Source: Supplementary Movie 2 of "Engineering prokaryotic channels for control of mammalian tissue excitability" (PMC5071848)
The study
The authors use lentiviruses to put small bacterial sodium channels, the potassium channel Kir2.1 and the gap junction protein connexin-43 (Cx43) into normally unexcitable human cells, and test their electrical behaviour.

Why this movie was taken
It tests one mutant bacterial channel, NavSheP D60N, in confluent monolayers of adult human dermal fibroblasts also expressing Kir2.1 and Cx43. Cells were stained with the voltage-sensitive dye Di-4-ANEPPS and mapped at 37 °C with a roughly hexagonal, 20 mm wide array of 504 optical fibres (2.4 kHz sampling, 750 µm resolution), so single cells are not resolved. Colour presumably reports the optical voltage signal, with blue as the low end; no colour key is given. The general protocol is a 10 ms point-electrode stimulus at 1 Hz. A title card comes first, then the map with a printed clock in seconds. The scale bar length is not stated. Monolayers may have randomly oriented or aligned cells; which are shown, and in what order, is unsure.

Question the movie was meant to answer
What does the membrane voltage signal do across the monolayer when it is stimulated, and with what shape and timing?

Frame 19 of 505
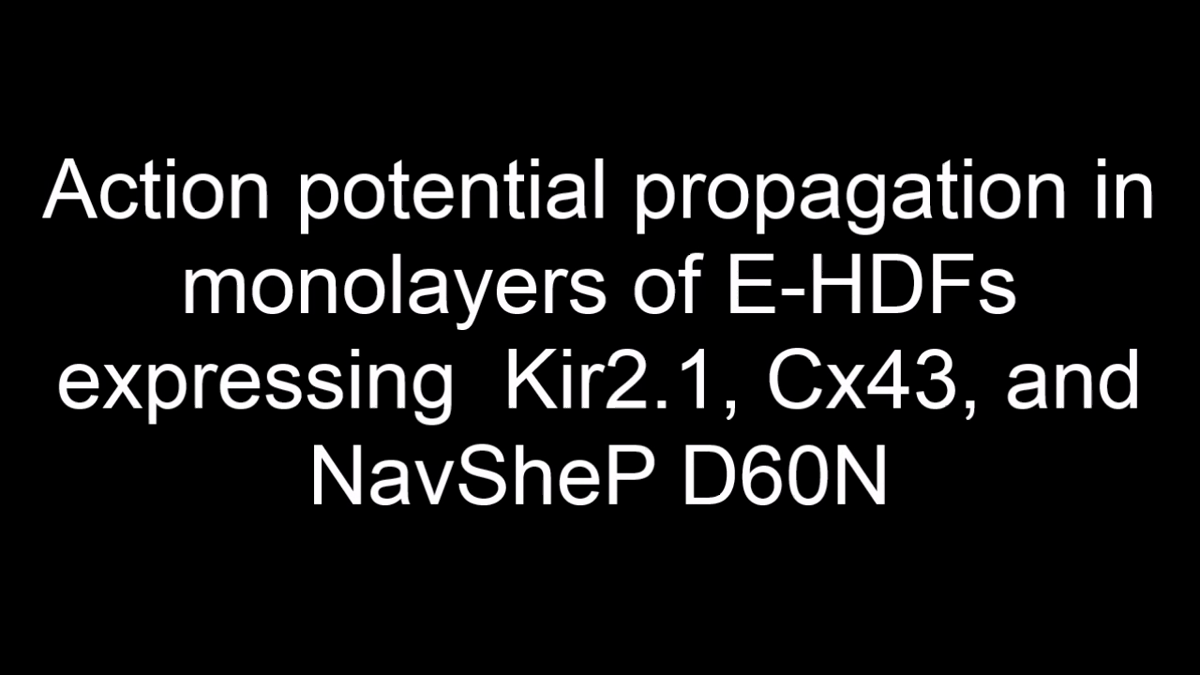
Dermal fibroblasts normally cannot fire, so these human cells have been given the minimal parts for a travelling action potential. Kir2.1 should hold the membrane near the potassium equilibrium potential, keeping the sodium channels closed and available; its conductance falls on depolarization and returns as the cell repolarizes. NavSheP D60N, a bacterial channel built from four identical subunits, should supply the regenerative inward sodium current once threshold is passed. Bacterial sodium channels generally inactivate far more slowly than mammalian ones, so a long action potential is likely. Cx43 gap junctions should carry current from excited cells into resting neighbours, bringing them to threshold in turn.

The experiment asks whether these three proteins suffice for a locally stimulated monolayer to conduct a wave, with what front shape and speed, and how fully it recovers. A regenerative wave should keep its amplitude far from the electrode, whereas passive spread would fade with distance. Cell alignment could stretch the front, since current usually travels more easily along aligned cells.

The electrical state of the cells is still unknown: this frame is only the title card, which names the engineered fibroblasts and their three proteins and announces propagation, but shows no tissue or voltage signal yet.

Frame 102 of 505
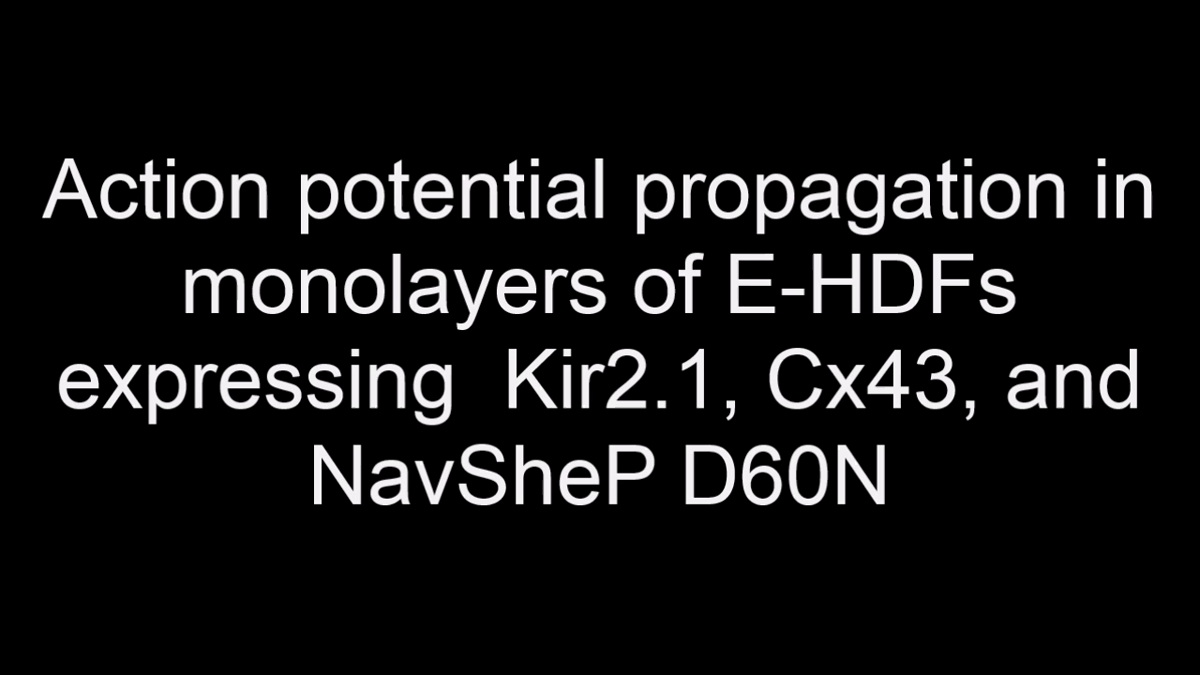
The fibroblasts' electrical state is still unobserved, because the title card remains on screen and no voltage map has appeared. This stretch therefore says nothing about whether the cells rest quietly, respond to the electrode or conduct a wave, and the time spent on the card is not a resting period of the tissue. "Action potential propagation" is still the authors' claim, to be tested against the map. The first useful evidence will be a uniformly low signal before the stimulus. That would fit Kir2.1 holding the coupled cells at a common negative potential, although the dye reports relative changes and cannot give the resting voltage itself.

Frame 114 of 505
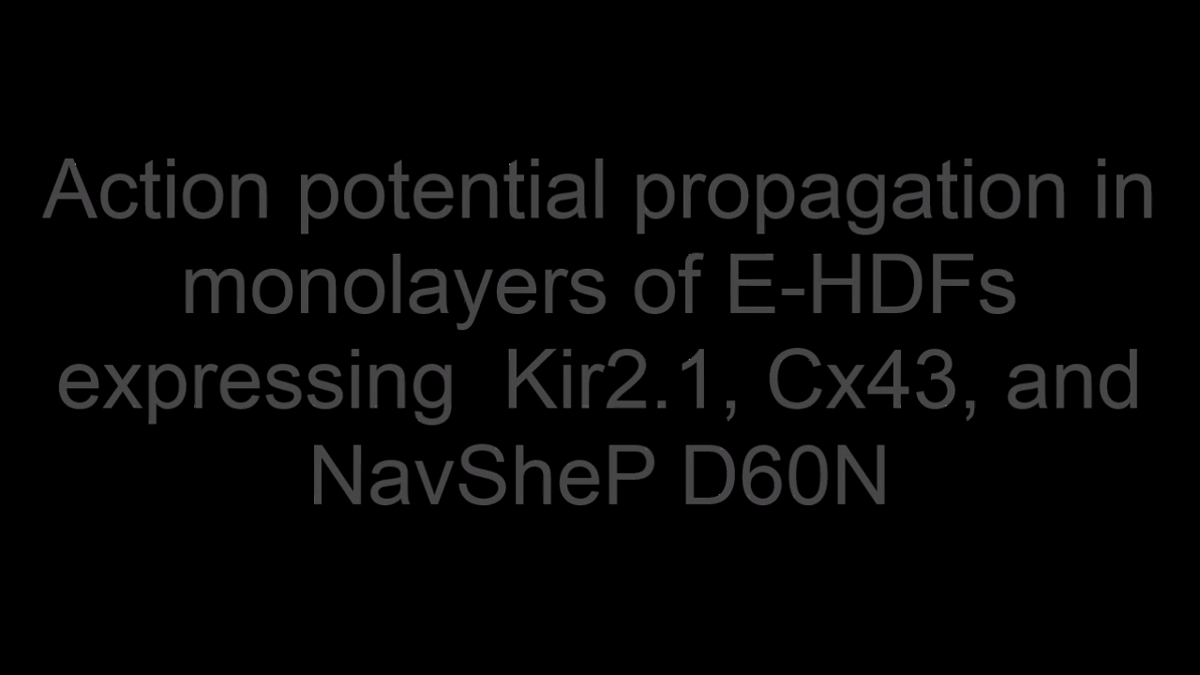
The monolayer's electrical behaviour remains unobserved: only the title card is fading out, and that dimming is an editing transition, not a fall in dye signal or a repolarization. Nothing can yet be said about whether these fibroblasts rest, fire or conduct.

Once the map appears, the site that depolarizes first should mark where the electrode acts. Cells there are driven partly by the injected current, so their response alone would not prove excitability. The stronger test is whether cells many millimetres away depolarize later and just as fully, well after the 10 ms pulse has ended, because only their own NavSheP D60N current, relayed through Cx43, could plausibly sustain that.

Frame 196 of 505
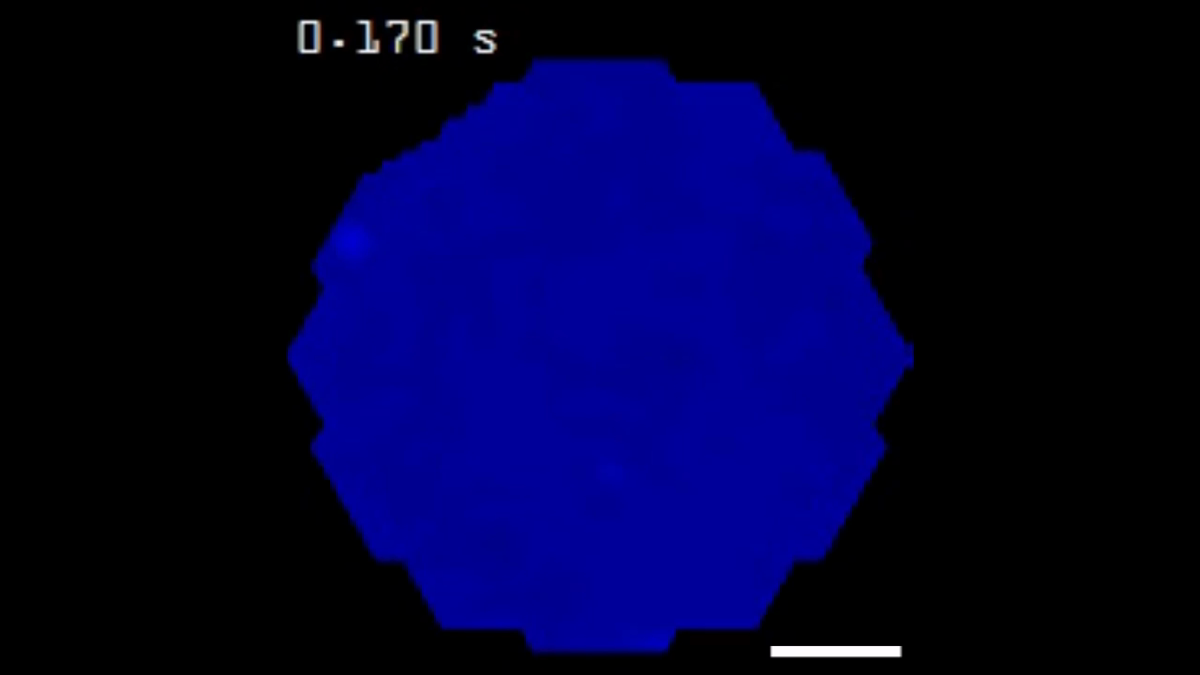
The engineered fibroblasts are electrically quiet at 0.170 s on the printed clock: the voltage signal is uniformly low across the mapped area, with no front or depolarized region. This fits Kir2.1 holding the coupled cells near a common negative potential, with NavSheP D60N closed and available. It is also the flat baseline that any non-firing monolayer would give, so it does not yet show excitability. One spot at the margin and a fainter one inside are slightly raised, but a single map cannot separate a local response to the electrode from noise in individual recording sites. Whether the stimulus has been delivered is unclear.

This first monolayer is labelled isotropic, so its cells are randomly oriented. Cx43 coupling should then pass current about equally well in every direction, and a wave from a point stimulus should spread as a roughly circular front at similar speed all round.

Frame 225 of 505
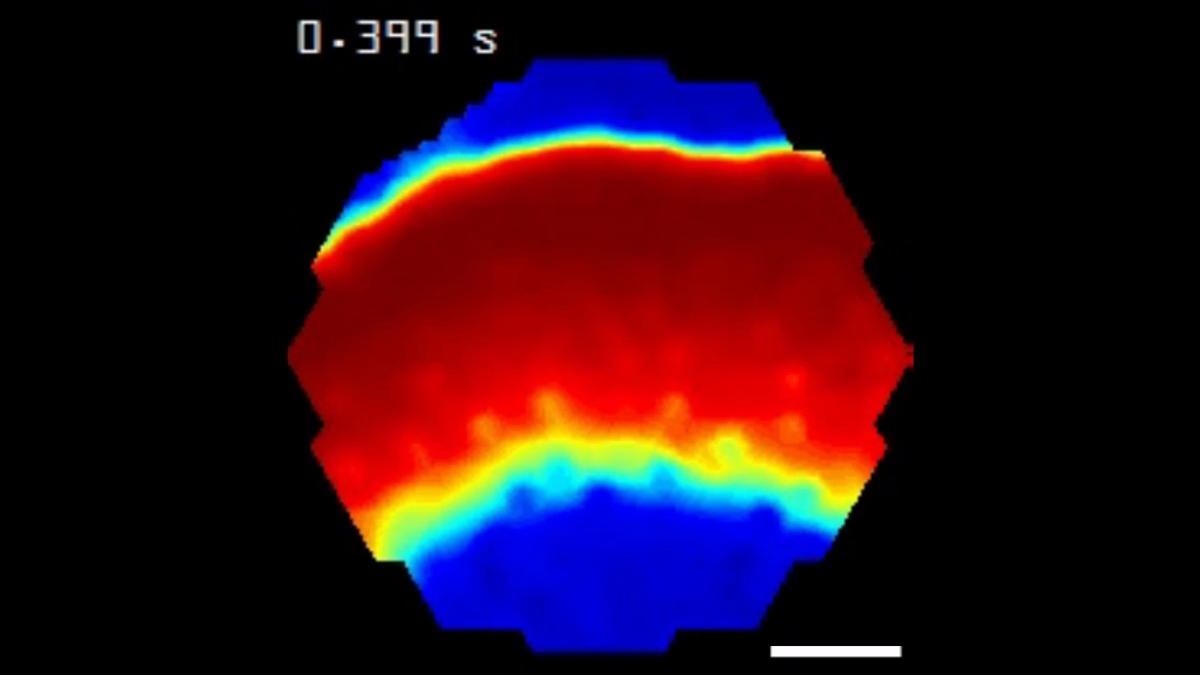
The engineered fibroblasts fire and conduct: an action potential enters at one margin between 0.178 and 0.186 s and crosses most of the monolayer by 0.399 s, advancing steadily at about 8 cm/s if the map is 20 mm wide. Cells over 15 mm from the entry site depolarize long after a 10 ms pulse would have ended, so passive spread cannot explain it. NavSheP D60N current, passed on through Cx43, probably brings each next patch to threshold. The front is sharp and roughly arc-shaped, fitting isotropic coupling. Nearly every site reaches exactly the top of the display range, so the signal looks scaled site by site and differences in amplitude are hidden.

Recovery follows in the same order, with each region staying depolarized about 0.12 to 0.14 s. The signal sags gradually, then falls across a broader, ragged band, consistent with slow NavSheP inactivation until recovering Kir2.1 current completes repolarization. The raggedness may be local variation or recording noise.

The raised spot on another margin noted earlier was not the origin, so it was probably a recording fluctuation.

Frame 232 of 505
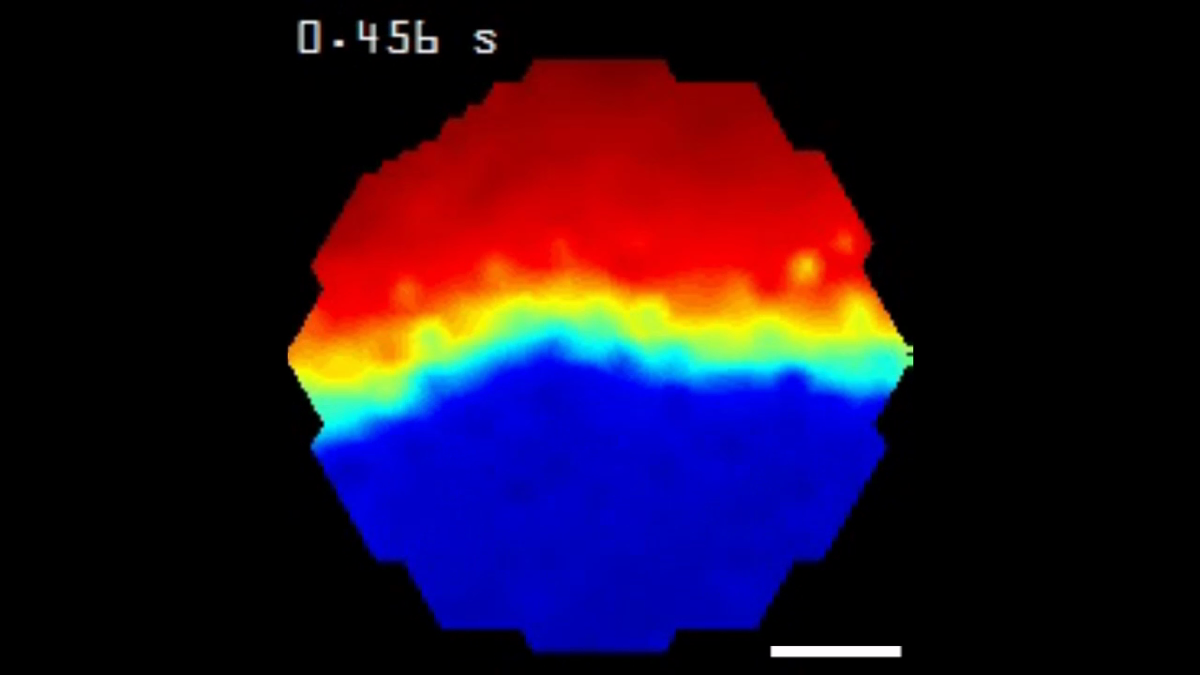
The action potential has now captured the whole mapped area: the front reaches the far margin at about 0.43 s and the last cells there are depolarized by 0.440 s. It does not slow, and the upstroke takes about 15 ms near the entry site and at the far margin alike, the mark of regenerative conduction, with each patch renewing the signal through its own NavSheP D60N current. Equal peak signal adds no support, because each site seems scaled to its own maximum.

Only recovery now moves. Along the middle of the monolayer the repolarizing band advances at roughly 7 cm/s, slightly slower than the front, so duration lengthens from about 0.12 s at the entry site to 0.14 s midway; one flank is shorter, near 0.12 s. At one place the signal stays within a few percent of its peak for about 50 ms, sags roughly 10% over the next 50 ms, then loses most of the rest in about 50 ms, some three times the upstroke. A rounded plateau of this kind fits slowly waning sodium current.

Recovered cells stay low beside depolarized neighbours, and no wave turns back. Strong Kir2.1 current and incompletely recovered NavSheP probably both prevent re-excitation. One small patch repolarizing early may be local variation or recording noise.

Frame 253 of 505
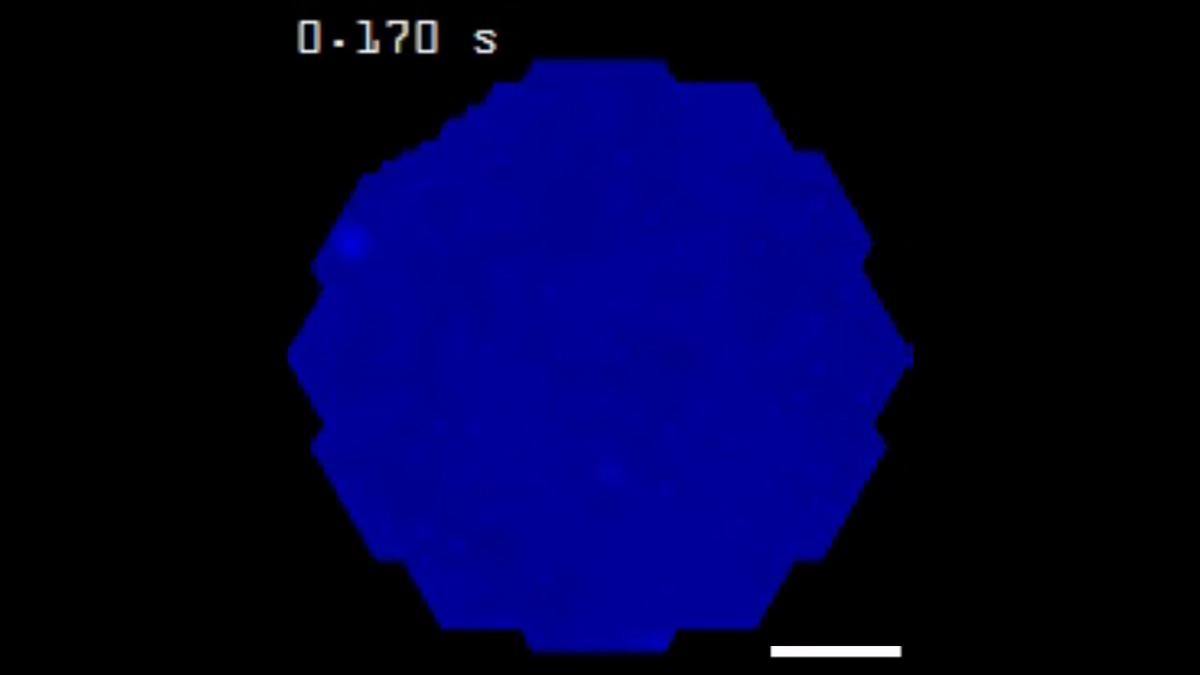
The monolayer completes its action potential and returns to rest. Up to about 0.48 s the recovery band keeps advancing at about 8 cm/s, but the last-excited cells then repolarize together rather than waiting for it. The far margin begins falling at one corner by 0.481 s, is mostly low by 0.514 s, and leaves only a small patch at the opposite corner, nearly gone at 0.546 s. These cells therefore stay depolarized for roughly 0.08 to 0.11 s against 0.12 to 0.14 s upstream. Probably, recovered neighbours draw current from them through Cx43 while no depolarized cells beyond support them; in heart tissue, too, late-excited cells and those at boundaries have shorter action potentials through such current flow (PMC3792354). Local differences in channel expression could contribute.

From 0.571 to 0.620 s the signal is uniformly low with no spontaneous refiring, fitting restored Kir2.1 control. The clock then jumps back to 0.170 s with the same marginal spot, so this is almost certainly a replay, not a second beat.

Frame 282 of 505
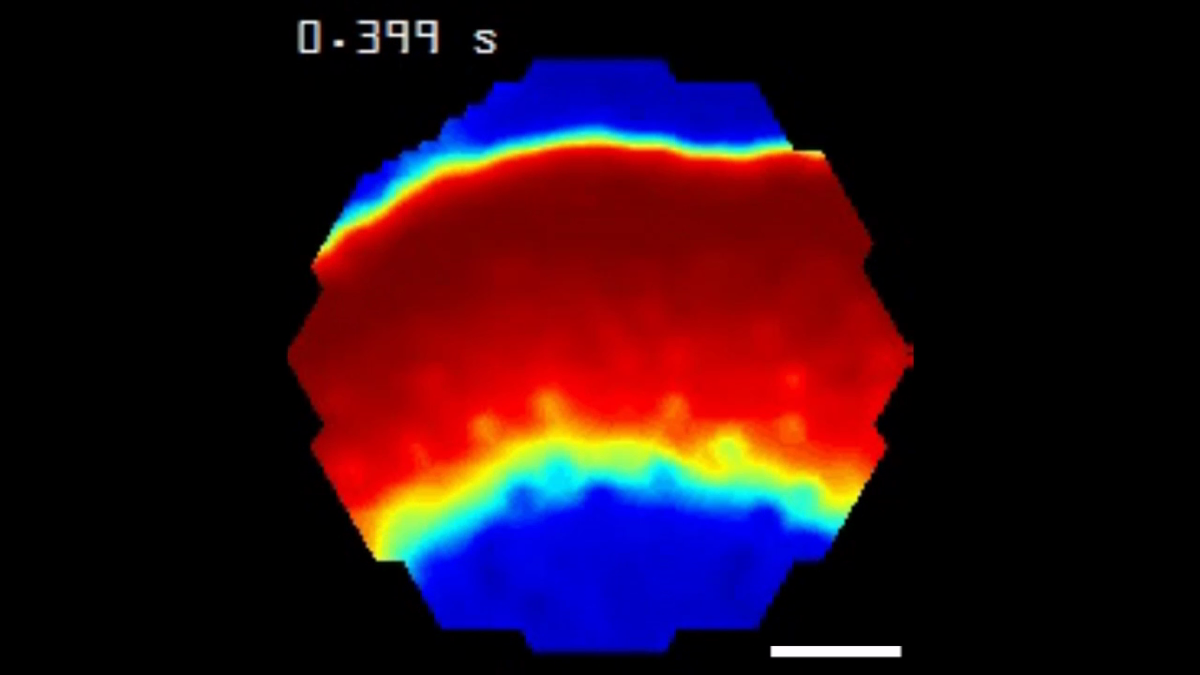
The fibroblasts' single recorded action potential is being replayed: clock and maps repeat the first pass, so this does not show that a second beat would match it. The replay does sharpen the account of how the wave starts and spreads. By 0.170 s, cells at the margin where the wave will enter are already very slightly raised, and more so at 0.178 s, perhaps an early foot fed through Cx43 from excited cells just outside the map.

Until 0.399 s, the front stays close to an arc of one circle centred about 3 mm beyond that margin, to within a few milliseconds. The flanks lag because they lie farther from the source. Speed is 7.5 to 8 cm/s in every direction sampled, which supports randomly oriented cells with uniform coupling. The front already moves at 8 to 9 cm/s over its first 3 mm, when it is strongly curved and few excited cells must charge many resting ones, so sodium current and coupling probably exceed the minimum needed.

Recovery again begins at the entry site by 0.317 s.

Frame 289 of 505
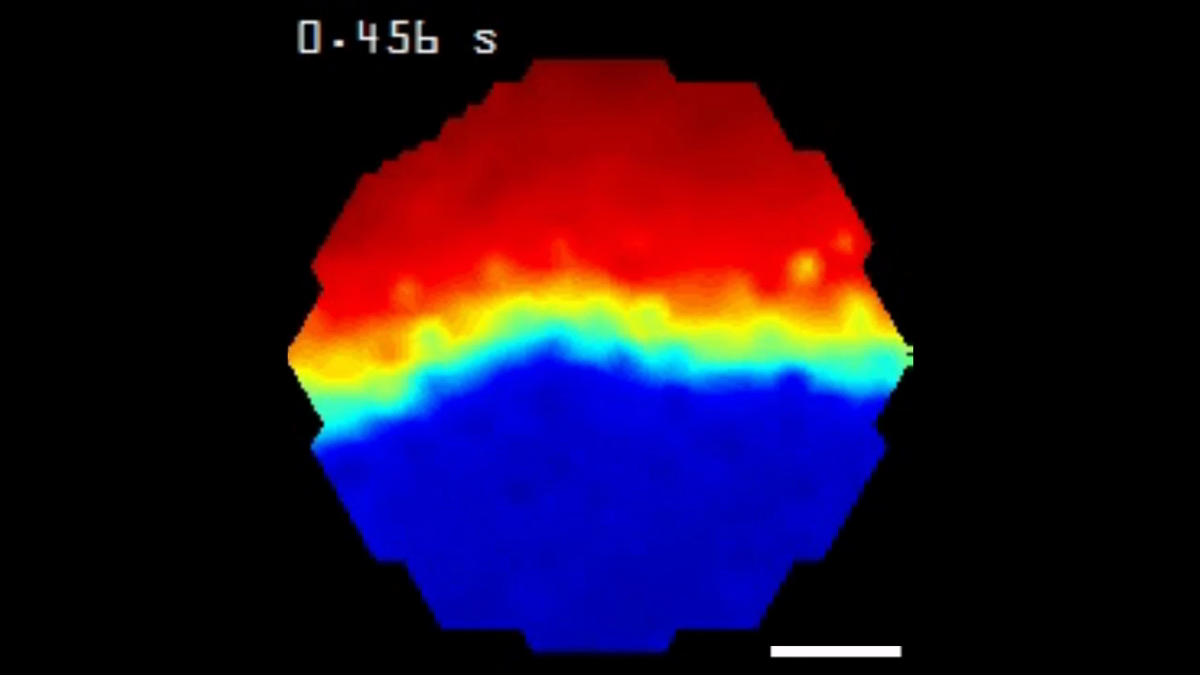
The fibroblasts finish conducting, so only recovery is left to move. The replay therefore adds detail, not a second beat. The front crosses the last few millimetres at a steady 8 cm/s or so, and all mapped cells are depolarized by 0.440 s. Whether the action potential keeps its full size to the edge cannot be read, since each site seems scaled to its own maximum. Along the ragged margin on one flank, cells rise slightly before the sharp upstroke arrives. This could be current delivered early through Cx43 and building up where few cells lie beyond, but incomplete edge recordings could look the same.

Behind, repolarization advances at 7 to 8 cm/s in a flatter, more uneven band. Its leading spots hold fixed positions for several maps while the band sweeps over them, which argues against purely random flicker. Each is about the size of one recording site, so local differences in NavSheP or Kir2.1 are possible, but site scaling is at least as likely, because Cx43 coupling should smooth such small voltage differences.

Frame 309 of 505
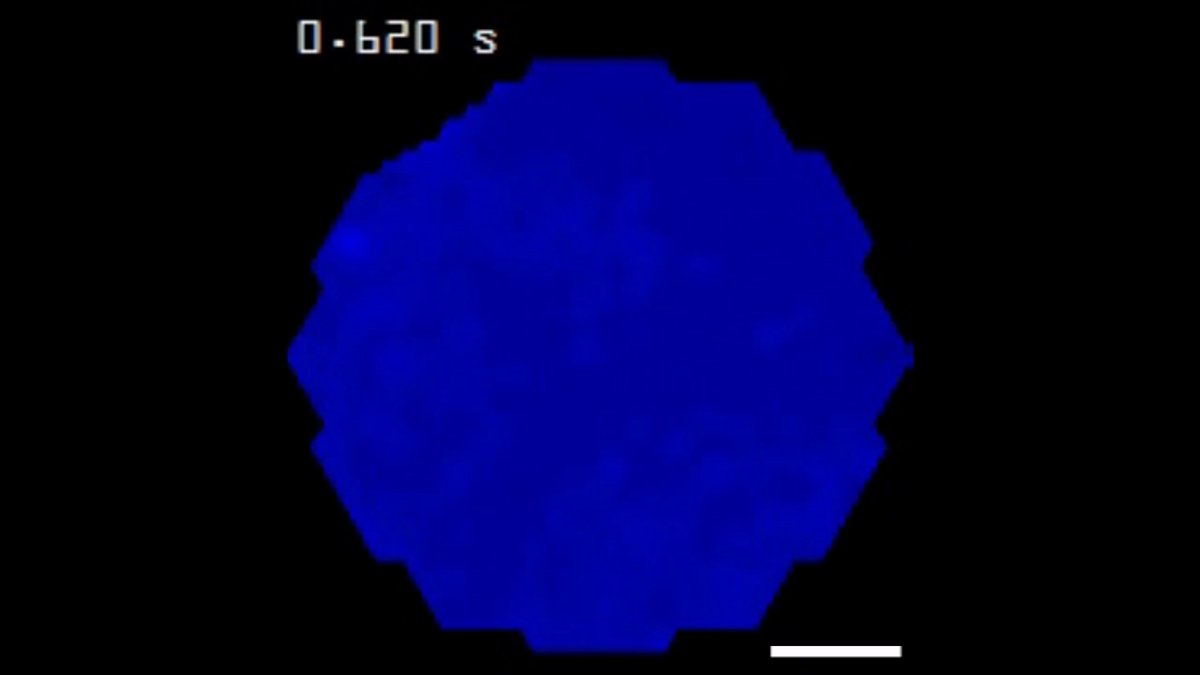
The fibroblasts finish repolarizing and stay at rest, again in replay. The recovery band advances at about 8 cm/s, while cells ahead of it fall on their own: one far corner is already dropping at 0.481 s and nearly at rest by 0.514 s, the middle of that margin follows, and the opposite corner is still partly depolarized at 0.538 s and recovers by 0.563 s. Both corners lie at a similar distance from the entry site, so edge geometry alone does not explain their roughly 40 to 50 ms difference, which weakens my earlier emphasis on current drain through Cx43. Uneven NavSheP or Kir2.1 expression, or unseen cells beyond the map, probably contributes.

The late corner collapses without re-exciting its recovered neighbours, so its outward current presumably stays below their threshold. The signal remains low to 0.620 s, about 0.3 s after the entry site recovered, with no afterdepolarization or spontaneous firing. Quiescence does not prove that excitability has returned; that would need a second stimulus.

